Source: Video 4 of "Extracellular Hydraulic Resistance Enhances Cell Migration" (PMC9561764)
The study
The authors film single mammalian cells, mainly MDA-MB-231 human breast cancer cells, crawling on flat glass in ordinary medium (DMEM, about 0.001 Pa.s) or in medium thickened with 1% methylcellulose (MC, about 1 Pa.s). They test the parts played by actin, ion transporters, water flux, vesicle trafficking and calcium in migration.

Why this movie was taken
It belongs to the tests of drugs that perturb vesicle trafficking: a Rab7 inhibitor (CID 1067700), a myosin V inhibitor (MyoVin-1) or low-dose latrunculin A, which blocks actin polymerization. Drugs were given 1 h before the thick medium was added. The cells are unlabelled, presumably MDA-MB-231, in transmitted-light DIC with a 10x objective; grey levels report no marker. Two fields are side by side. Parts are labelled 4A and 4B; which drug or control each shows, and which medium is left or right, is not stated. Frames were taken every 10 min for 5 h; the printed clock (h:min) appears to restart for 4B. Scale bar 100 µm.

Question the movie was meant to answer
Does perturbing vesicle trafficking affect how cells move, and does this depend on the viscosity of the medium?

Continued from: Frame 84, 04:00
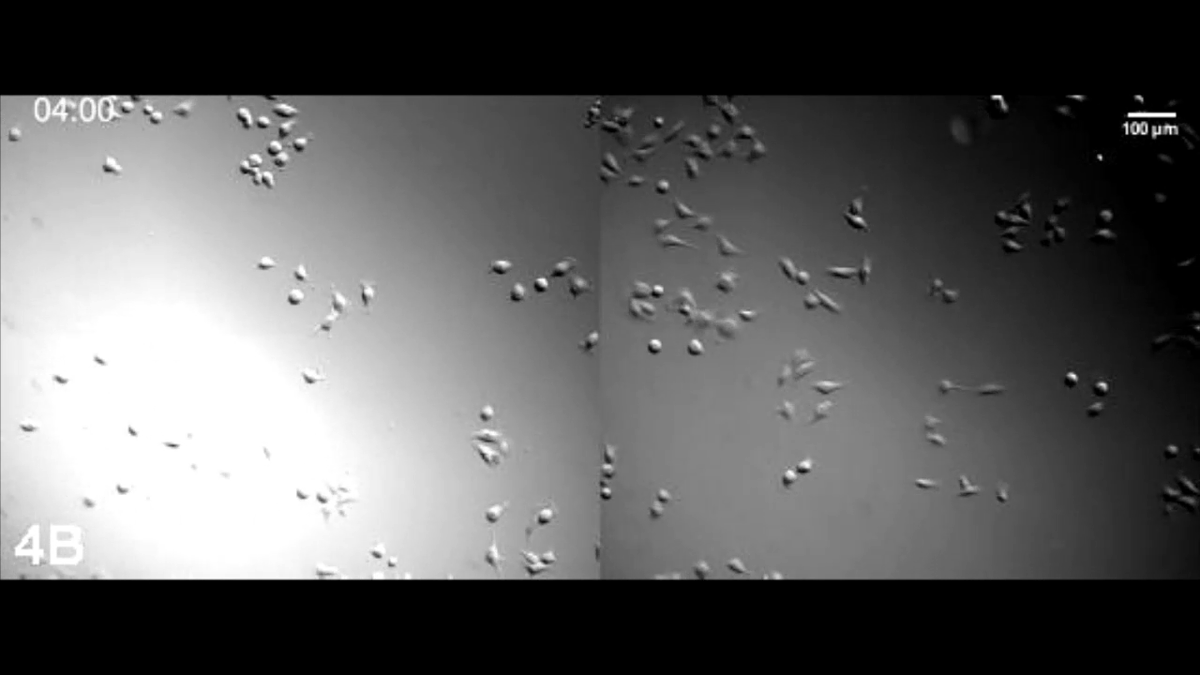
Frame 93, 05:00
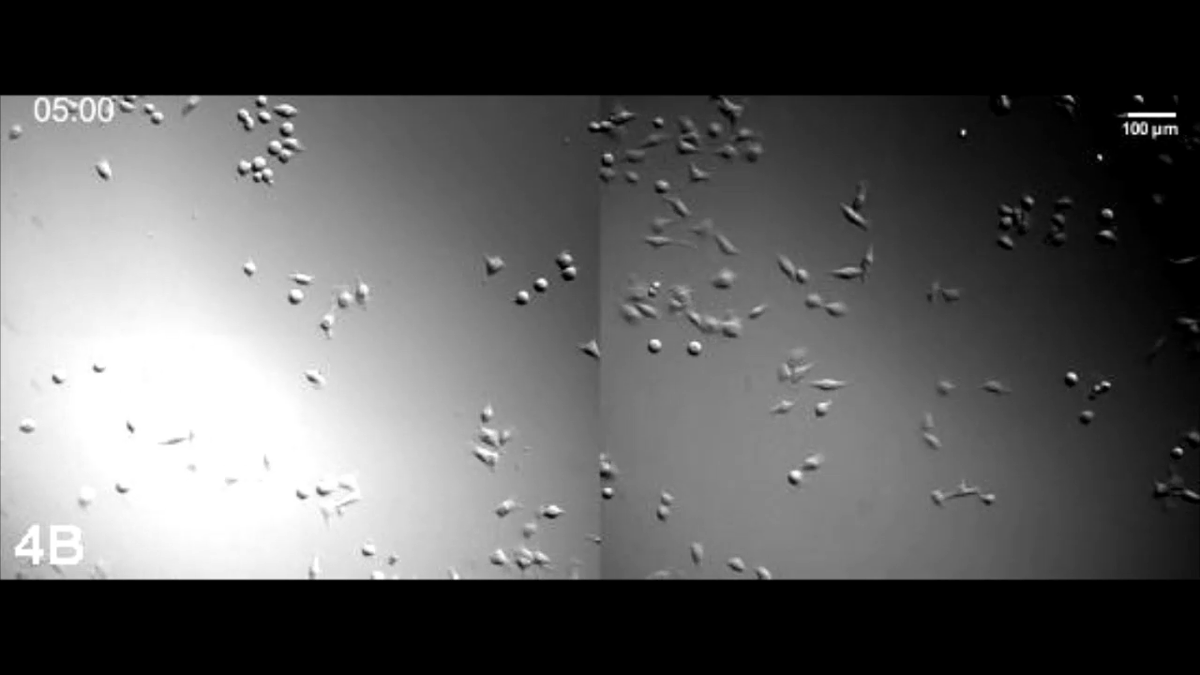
The left-hand cells do not settle into stable polarity; traction and contraction keep trading places. Near that field's centre, the two end-to-end cells stay stretched on a thin link until about 04:50, then draw apart and shorten by 05:00. The flattening noted in the right-edge row was transient: its outer pair rounds into a doublet, while another member becomes angular. Elsewhere a compact cluster loosens, a lower cell lengthens into a spindle, and tethers near the bottom are lost. Actin assembly and adhesion evidently work, but new anchors are probably too short-lived for sustained travel.

On the right, a long process between two cells is withdrawn by 04:40, while a lower trio draws into a connected arch, apparently pulling on shared contacts. A cluster farther across rounds up. One cell that had stayed spherical since about 01:40 becomes an even, waisted dumbbell at 04:50 and unequal bodies with a small piece beside them at 05:00. The waist favours a late division, perhaps a faulty one after a long mitosis, although apoptotic fragmentation is possible. Both fields end remodelling more than travelling, shifting about 2.8 µm per 10 min; without treatment and medium labels, this similarity cannot be assigned to trafficking, actin or viscosity.

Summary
Crawling breast cancer cells balance actin-driven protrusion and adhesion against actomyosin contraction. Vesicle traffic probably helps by recycling membrane and integrins, but no vesicles are visible here. In 4A, left-hand cells withdrew their margins and mostly rounded up nearly in place by 01:20. From about 02:00 some respread, unevenly and reversibly; by 05:00 several had regained processes or spindle shapes, with little travel. Right-hand cells also rounded at times, but scattered and exchanged neighbours faster: over 2 h they moved on average about 25 µm net, against 16 µm on the left, and the gap did not narrow.

In 4B, the right-hand population began better spread than in 4A. Left-hand spindles and stellate cells rounded in a staggered way by 01:20, put out short processes by 02:40 and became partly polarised by 04:00; one rounded pair detached. Several right-hand cells rounded too. The two fields travelled equally little, about 18 and 19 µm net in 2 h. Rounding was therefore partly reversible: protrusion and adhesion were not abolished, but stable polarity and sustained travel seldom followed. Probable divisions in both parts suggest that cytokinesis continued.

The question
Taken alone, the movie does not answer the question, because neither the drugs nor the media are identified by field. It partly shows a related point: the right-hand cells outrun the left-hand ones about 1.5-fold in 4A, but not in 4B. In another movie of the same paper with two fields side by side, Supplemental Video 1 (treatment also not stated here), the right-hand cells moved about 1.6 times farther. If all share one layout of media, 4A keeps a viscosity difference that 4B has lost; this is a guess, and starting shape, cell density or handling could also differ. One field per condition allows no firm statistics. Respreading in the left-hand fields shows only that any inhibition is incomplete or adaptable. An answer needs labelled drug and vehicle fields in both media, with tracked speeds and spread areas.

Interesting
1. Left-hand cells in both parts round early, then partly respread, yet only in 4A do they travel less than their right-hand counterparts. Shape and travel may therefore be limited by different steps. Early rounding could be a transient contractile or detachment response to medium exchange, or adaptation to drug. I am fairly sure of the pattern, unsure of the cause. Mock exchange and washout, with actin, paxillin and myosin reporters, would separate these.

2. Thin strands link separating cells; after one was lost (4A left, by 04:20), a partner polarised away from the other. Tethers may restrain escape or orient polarity. Confidence is low, since this is one case and the strand could be a retraction fibre or division bridge. Laser cutting, with membrane and midbody markers, would test it.

3. Round cells resolve into two bodies in 4A left (01:00), 4A right (04:00 and 04:50) and 4B right (around 01:00, 02:30 and, less cleanly, 04:50). Division probably contributes to apparent rounding and could bias motility counts; the last case stayed spherical for about 3 h and ended in unequal pieces, so a faulty division or death is possible. Confidence is moderate for division, low for death. Histone and caspase reporters would distinguish them.

